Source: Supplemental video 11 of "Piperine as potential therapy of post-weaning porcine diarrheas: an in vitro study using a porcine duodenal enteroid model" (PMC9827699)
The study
The authors grow enteroids (mini-guts) from duodenal crypts of weaned piglets and test how piperine, an alkaloid from black pepper, affects oxidative stress, inflammatory responses, barrier leakage and fluid secretion, all processes linked to post-weaning diarrhea.

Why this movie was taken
It is one condition of a swelling assay, in which the area of each enteroid is measured as a readout of fluid secretion. 3D enteroids in Matrigel in a 48-well plate were treated with 20 μg/mL piperine for 1 h, then 100 nM STa (heat-stable E. coli enterotoxin, used as a secretagogue) was added. Other movies show vehicle, STa alone, and STa with other inhibitors. Single panel, greyscale, apparently transmitted light with no fluorescent marker. Images every 5 min; the yellow clock (h:mm:ss) runs from 0:00:00 to 3:00:00. Whether zero is exactly the moment of STa addition is not stated. Scale bar 1000 µm.

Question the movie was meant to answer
Does the size of the enteroids change over 3 h with STa in the presence of piperine, and if so, how?

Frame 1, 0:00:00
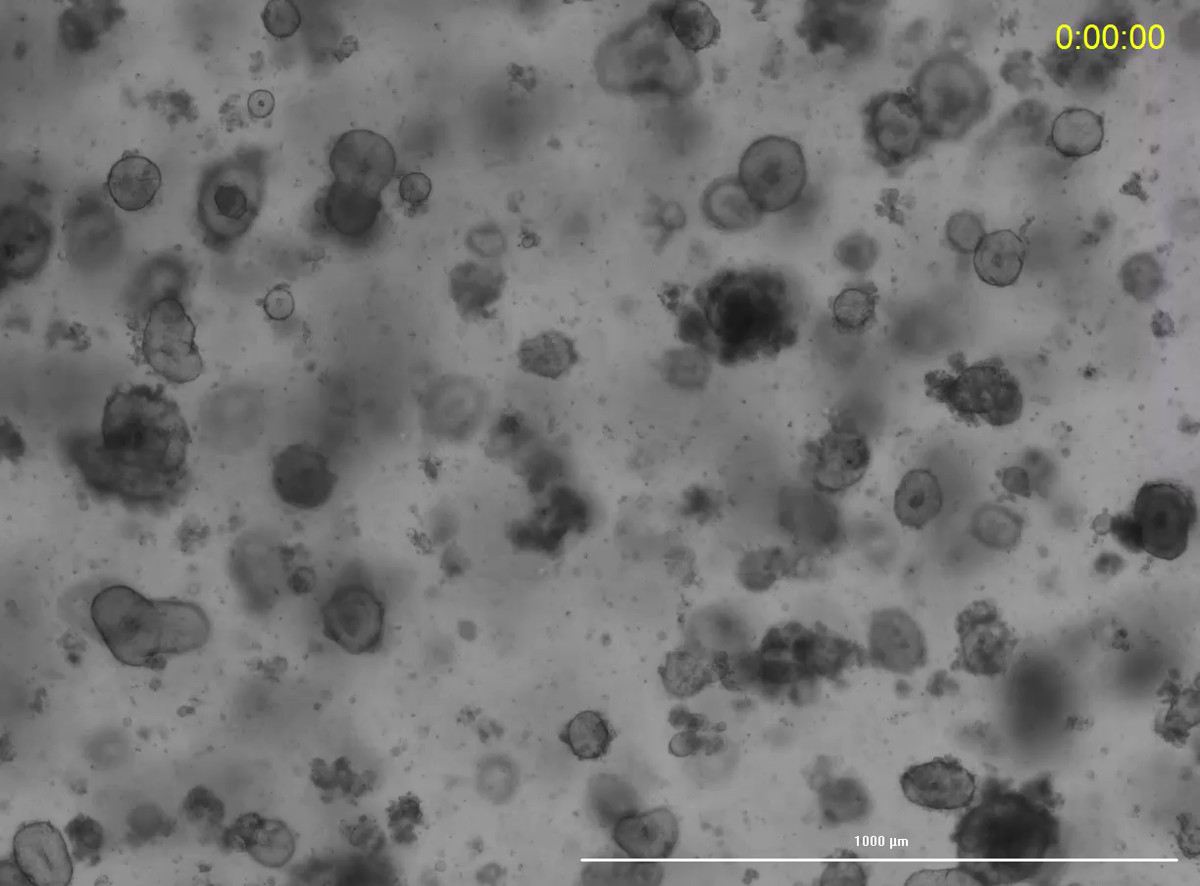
Each enteroid is a closed epithelial sac grown from piglet duodenal crypt cells, normally with its apical membranes facing a sealed lumen and its basal side against the Matrigel. STa activates guanylate cyclase C, mainly on the apical membrane. In intestinal epithelium the resulting cGMP opens CFTR through protein kinase G II and restrains sodium uptake by NHE3, so chloride and bicarbonate enter the lumen and sodium and water follow. Because fluid has no outlet, net secretion stretches the wall and enlarges the enteroid's outline. Added STa must still reach its receptor, perhaps by this small peptide crossing between cells. The experiment asks whether enteroids pretreated with piperine still swell; piperine could act anywhere from receptor to ion transport, and size alone cannot tell which.

At the start the population is mixed. Many enteroids are smooth, rounded cysts about 50–130 µm across, with a thin rim around a paler interior, so they already hold some fluid. Several contain a dark central clump, probably shed dead cells. Others are dense, lobed or fringed with cell debris, and may respond less visibly. Those blurred above or below the focal plane are poor for measuring area. This single frame gives the baseline but cannot show whether secretion has begun.

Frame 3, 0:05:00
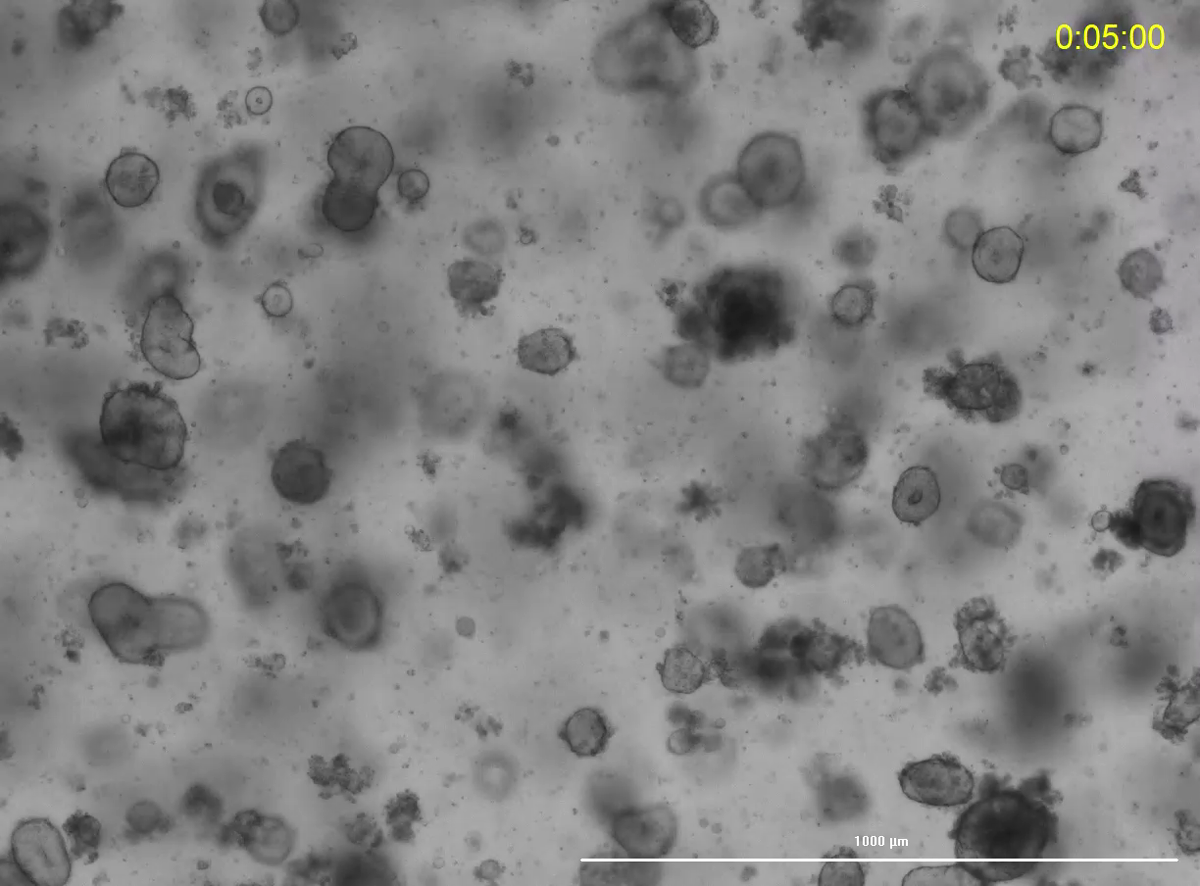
The enteroids have not measurably swollen in these first five minutes. Smooth cysts in focus keep their diameters, including the oval one with a dark plug in its lumen, and their rims have not obviously thinned. The plane of focus shifted slightly, sharpening some walls and blurring others, so those edges should not be read as growth or shrinkage.

This does not yet show that piperine blocks the response. If STa has just been added, it may still be diffusing through the Matrigel and reaching its receptor, and cGMP must then build up before CFTR opens. Early secretion would also be hard to see: in a roughly spherical cyst 100 µm across, a 5 µm gain in diameter takes about 16% more volume. A little fluid could therefore be entering the lumen undetected, or secretion and absorption could still be balanced. The cysts also hold their shape, with no sign of collapse, so their walls are probably still retaining fluid.

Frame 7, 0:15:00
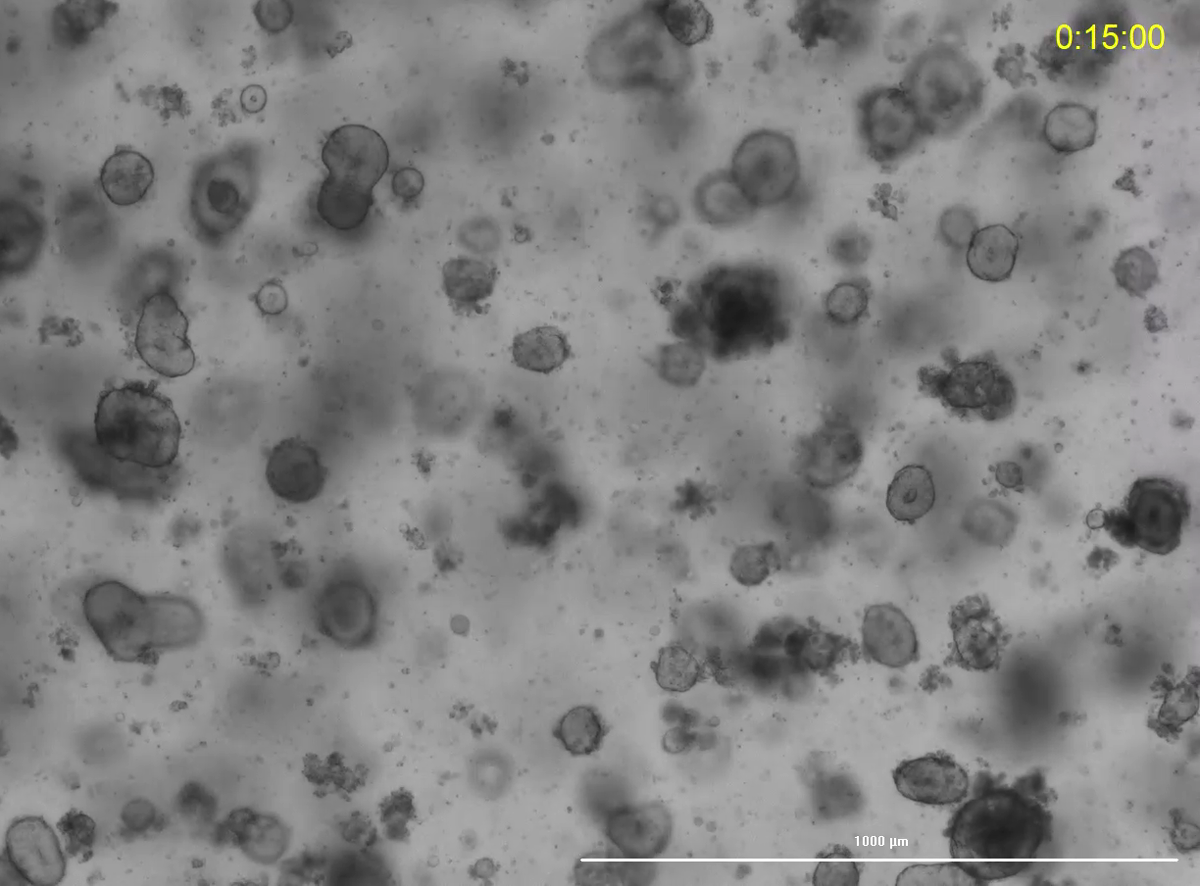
The enteroids still show no measurable swelling at 15 minutes, so any net fluid secretion into their lumens remains too small to enlarge them. Sharply focused cysts keep their diameters to within about 4 µm, and the oval one still holds its luminal plug in place, although the plug is slightly paler. All the enteroids shifted together by roughly 10 µm, which is movement of the gel or stage rather than cell migration.

Shape adds a clue that diameter cannot. A creased or pinched wall can take in fluid by unfolding before it has to stretch, yet the notched enteroid keeps its indentation. Luminal pressure there has therefore probably not risen much, although stiff tissue or surrounding Matrigel could also hold the fold.

The lag could mean that STa is still reaching its receptor or that cGMP is building up. Piperine could also be weakening the response, but that needs the STa-alone time course for comparison.

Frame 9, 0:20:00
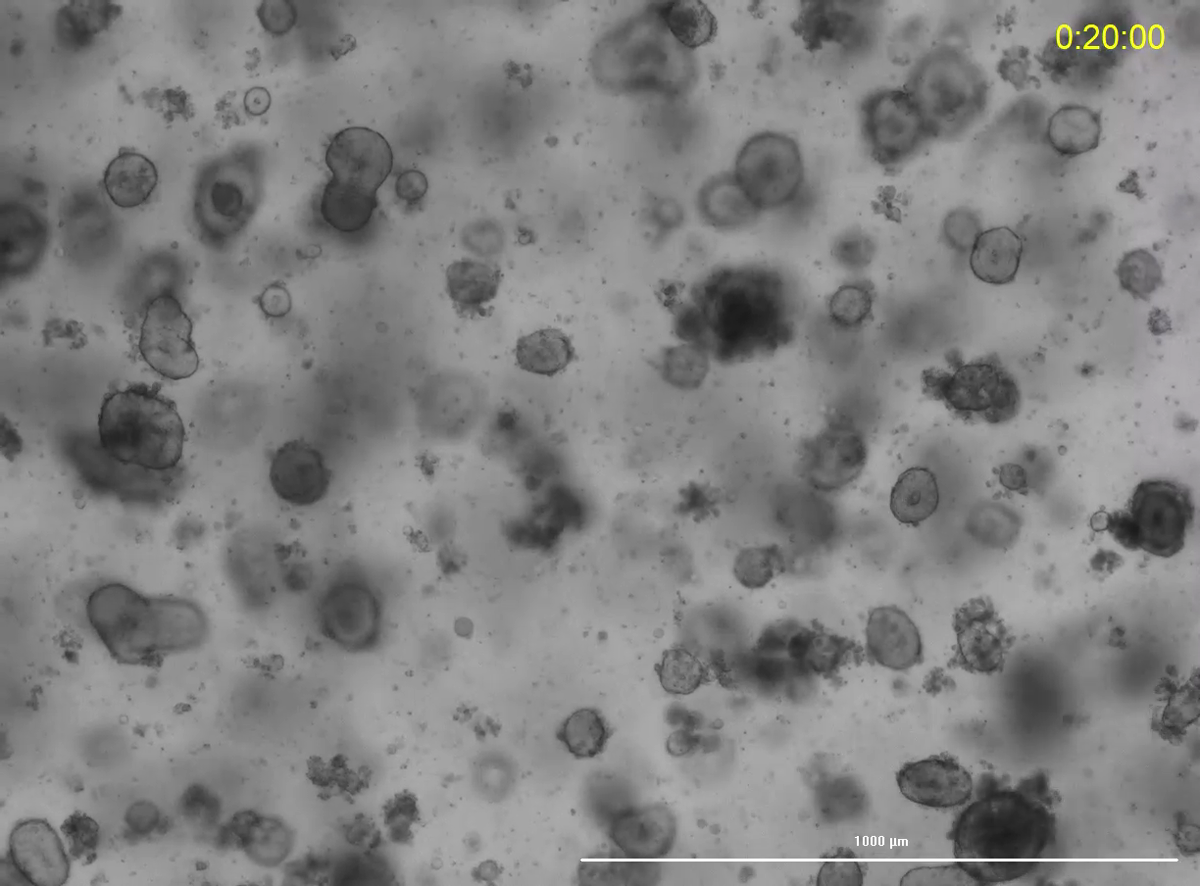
The enteroids still show no clear swelling at 20 minutes, but the plug in the oval cyst's lumen is loosening or thinning: it has grown paler and now shows a light centre. Its outer wall has not moved by more than the uncertainty in placing the edge. If a little fluid is entering, it could first separate the packed luminal material or the apical surfaces around it, long before the outline widens. A small tilt or drift of this cyst relative to the focal plane could look similar.

The smallest cysts, about 45–55 µm across, are a useful check. If every cyst secreted equally per area of wall, their radii would grow at roughly similar rates, so the small ones would gain the largest fraction of their size. They have not visibly grown either, so the lack of outer swelling is not confined to large or debris-laden enteroids. The notched enteroid also keeps its fold.

Walls remain intact in outline, with no collapse to suggest obvious leakage or epithelial injury. A slow start to STa signalling and piperine inhibition both still fit, as does fluid uptake balancing secretion.

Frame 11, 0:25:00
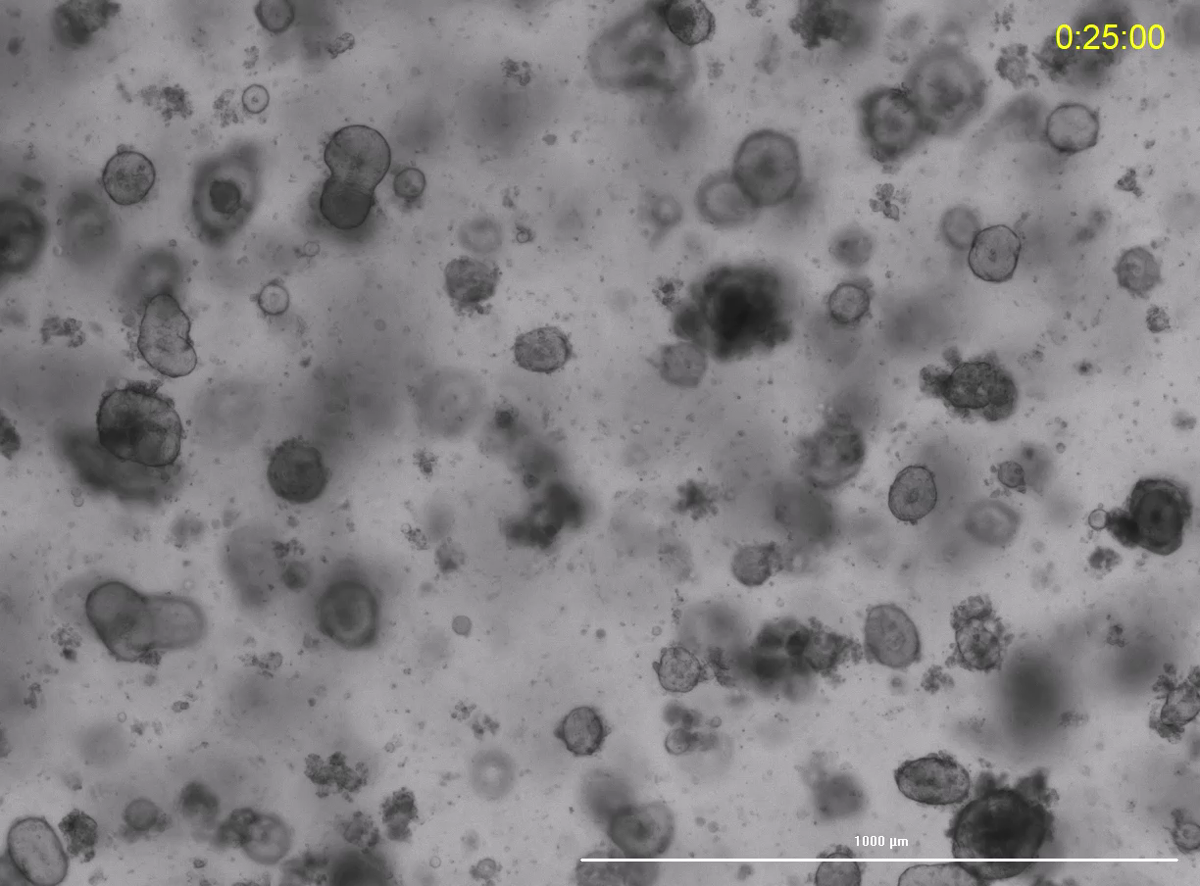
The enteroids still show no measurable swelling at 25 minutes, yet the interiors of the two sharpest oval cysts are changing. The dark plug of one has lost much of its contrast, and an inner contour around paler material is appearing in the other. This would fit an apical surface beginning to part around a small lumen. The view became slightly crisper at the same time, so a changed optical section is the main alternative. A general change in sharpness does not explain it well, however, because the dense cores of other cysts in this field stay dark.

The outlines still put a rough limit on transport. For smooth, rounded cysts, a radius gain of under about 2 µm in 25 minutes means net fluid entry below roughly 0.5 µL per cm² of wall per hour. That limits the difference between secretion and absorption, not CFTR activity itself. Only a little fluid would be needed to open a lumen, so a weak STa response and a strong but incomplete piperine block both fit. The walls show no rupture or collapse.

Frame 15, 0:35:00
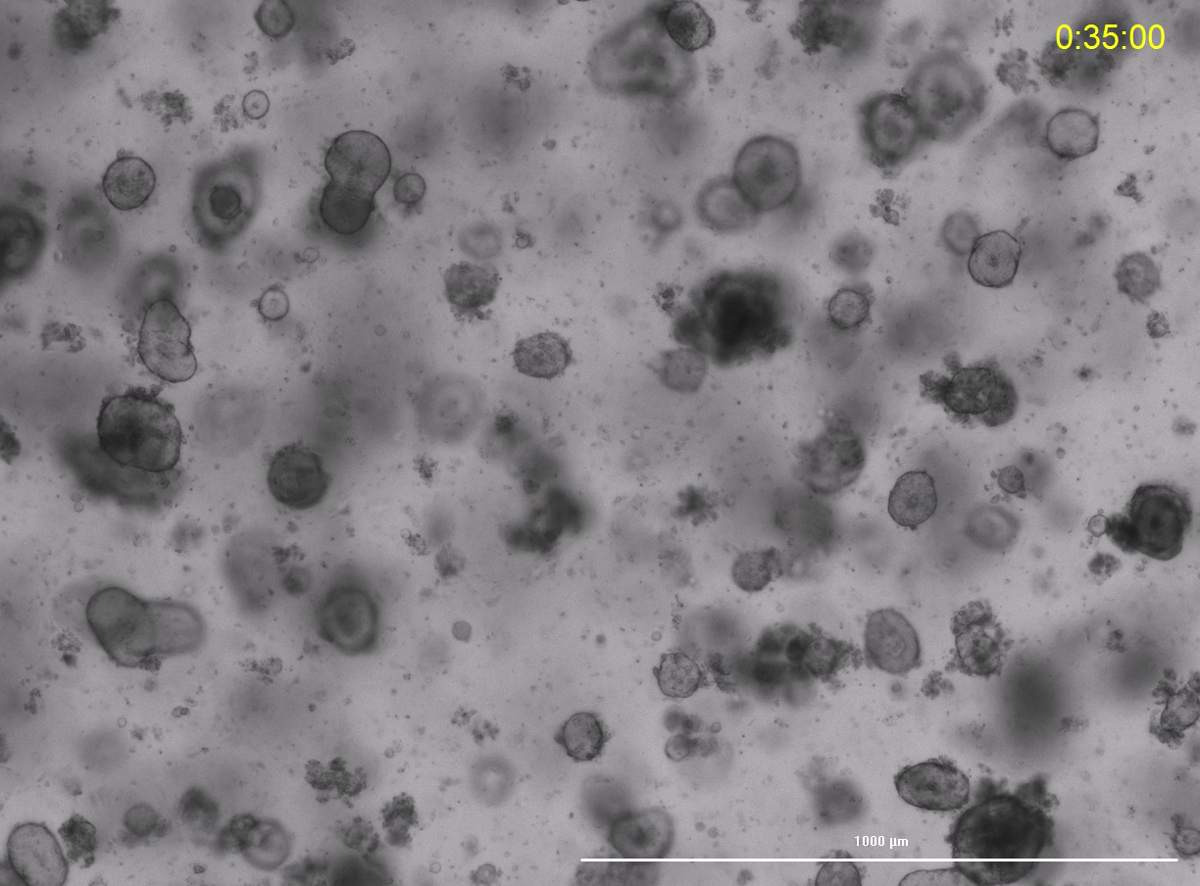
The enteroids still have not measurably swollen at 35 minutes, so net fluid entry into their lumens remains small, although one oval cyst now has a clear inner contour that may be its apical surface. In-focus cysts keep their outer diameters to within edge uncertainty, and the notched enteroid keeps its fold. One angular cyst also keeps its nearly straight sides and corners, although rising luminal pressure should tend to round it. The whole field moved together by about 10 µm, so this was not migration.

If the radius gain is still under about 2 µm, the average limit tightens to roughly 0.35 µL per cm² of wall per hour. In another pig enteroid study, spheroids from duodenum swelled clearly within a two-hour assay after guanylin, which uses the same receptor as STa, and also enlarged with an E. coli enterotoxin mixture [PMC8235647]. Ligands added outside can therefore act on such enclosed sacs, and a simple delay is becoming less convincing. Piperine inhibition remains plausible rather than shown. The intact outlines give no sign of gross epithelial damage, though slow leakage could still offset secretion.

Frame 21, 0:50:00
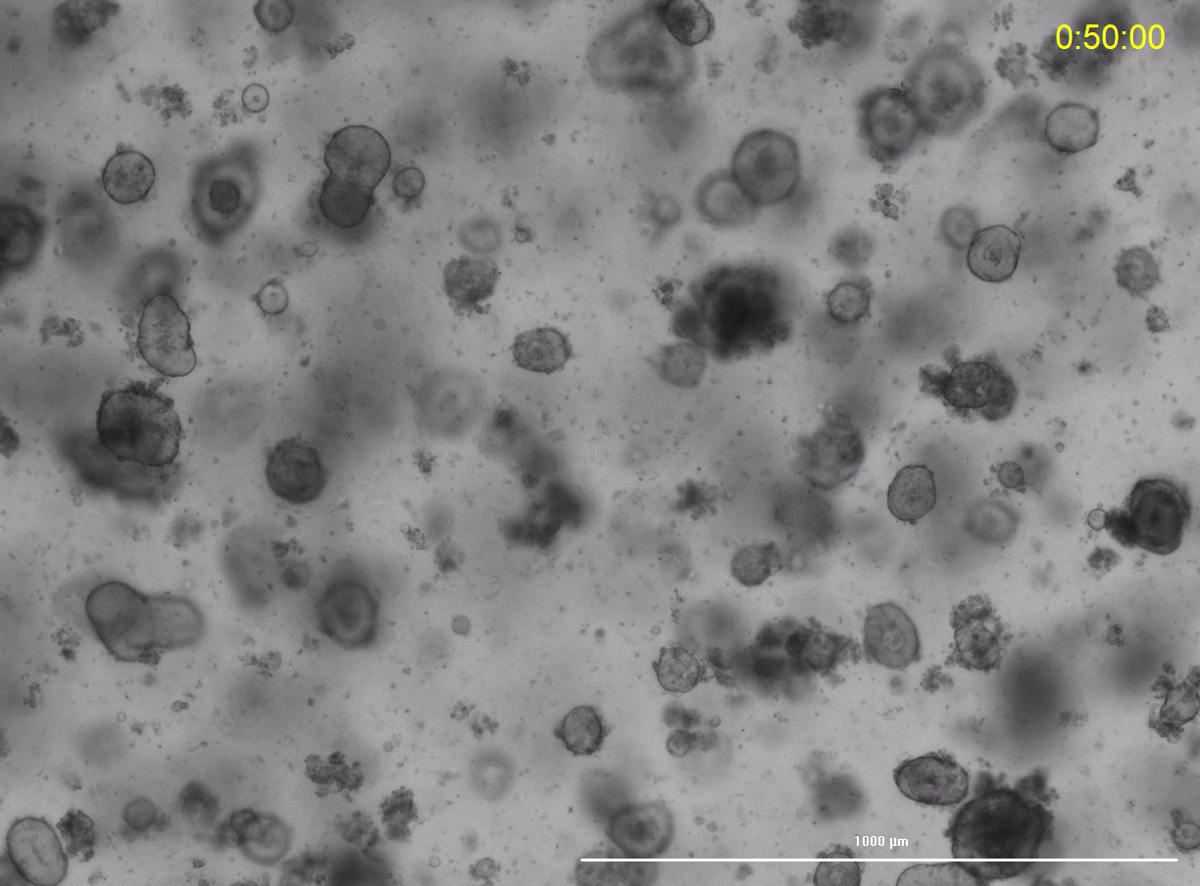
A few enteroids begin to round up and fill slightly by 50 minutes, while most still keep their size. The angular cyst has softened its corners and widened by about 1 µm, and a faint inner ring is forming around the material in its centre. The oval cyst whose lumen held a dark plug has also gained about 1 µm, and that plug is now only pale, granular material. Fluid pushing out flat walls and opening a lumen would produce these changes together. Relaxing actomyosin tension could round a cyst, but would not by itself enlarge it.

The changes remain close to the edge uncertainty of any single frame, and another smooth round cyst nearby has not grown at all. Neighbouring structures keep their sharpness, so refocusing is not an obvious explanation.

A radius gain of about 1 µm since the start corresponds to net entry near 0.1 µL per cm² of wall per hour. Strong secretion without matching absorption or leakage is therefore unlikely. Partial suppression by piperine fits, but so do a weak STa response and slow growth that does not depend on STa.

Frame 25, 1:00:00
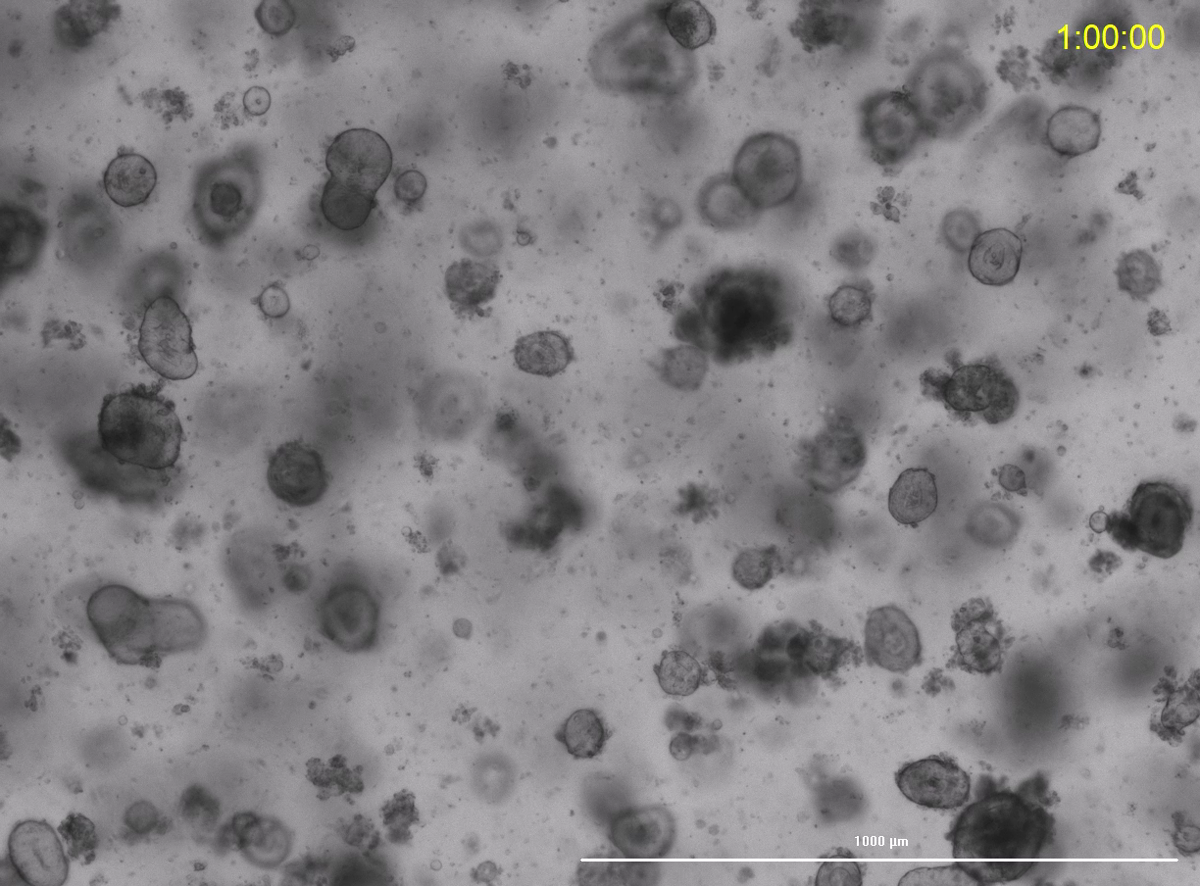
The angular cyst continues to round up and enlarge slightly at one hour, so a little net fluid is probably collecting in its lumen. It is about 3 µm wider than in the first minutes, roughly 7% more area, and a ring about 35 µm across now surrounds its central material. That ring may be the apical surface lifting away from luminal contents. The oval cyst with the faded plug has gained about 3%, but most other measured enteroids have changed by 4% or less and one smooth round cyst not at all. The population is therefore close to balance rather than swelling strongly.

If zero was near STa addition, slow passage through the Matrigel becomes a less likely explanation for the weak response. A peptide of about 2 kDa should diffuse through a gel up to roughly 1 mm thick within tens of minutes. Crossing the epithelium to reach luminal guanylate cyclase C could still be limiting. Otherwise, the restraint probably lies later: too little cGMP, little CFTR-driven secretion, or absorption or leakage nearly matching it. Piperine could act at several of these steps, but only the STa-alone enteroids can show how large the response should be.

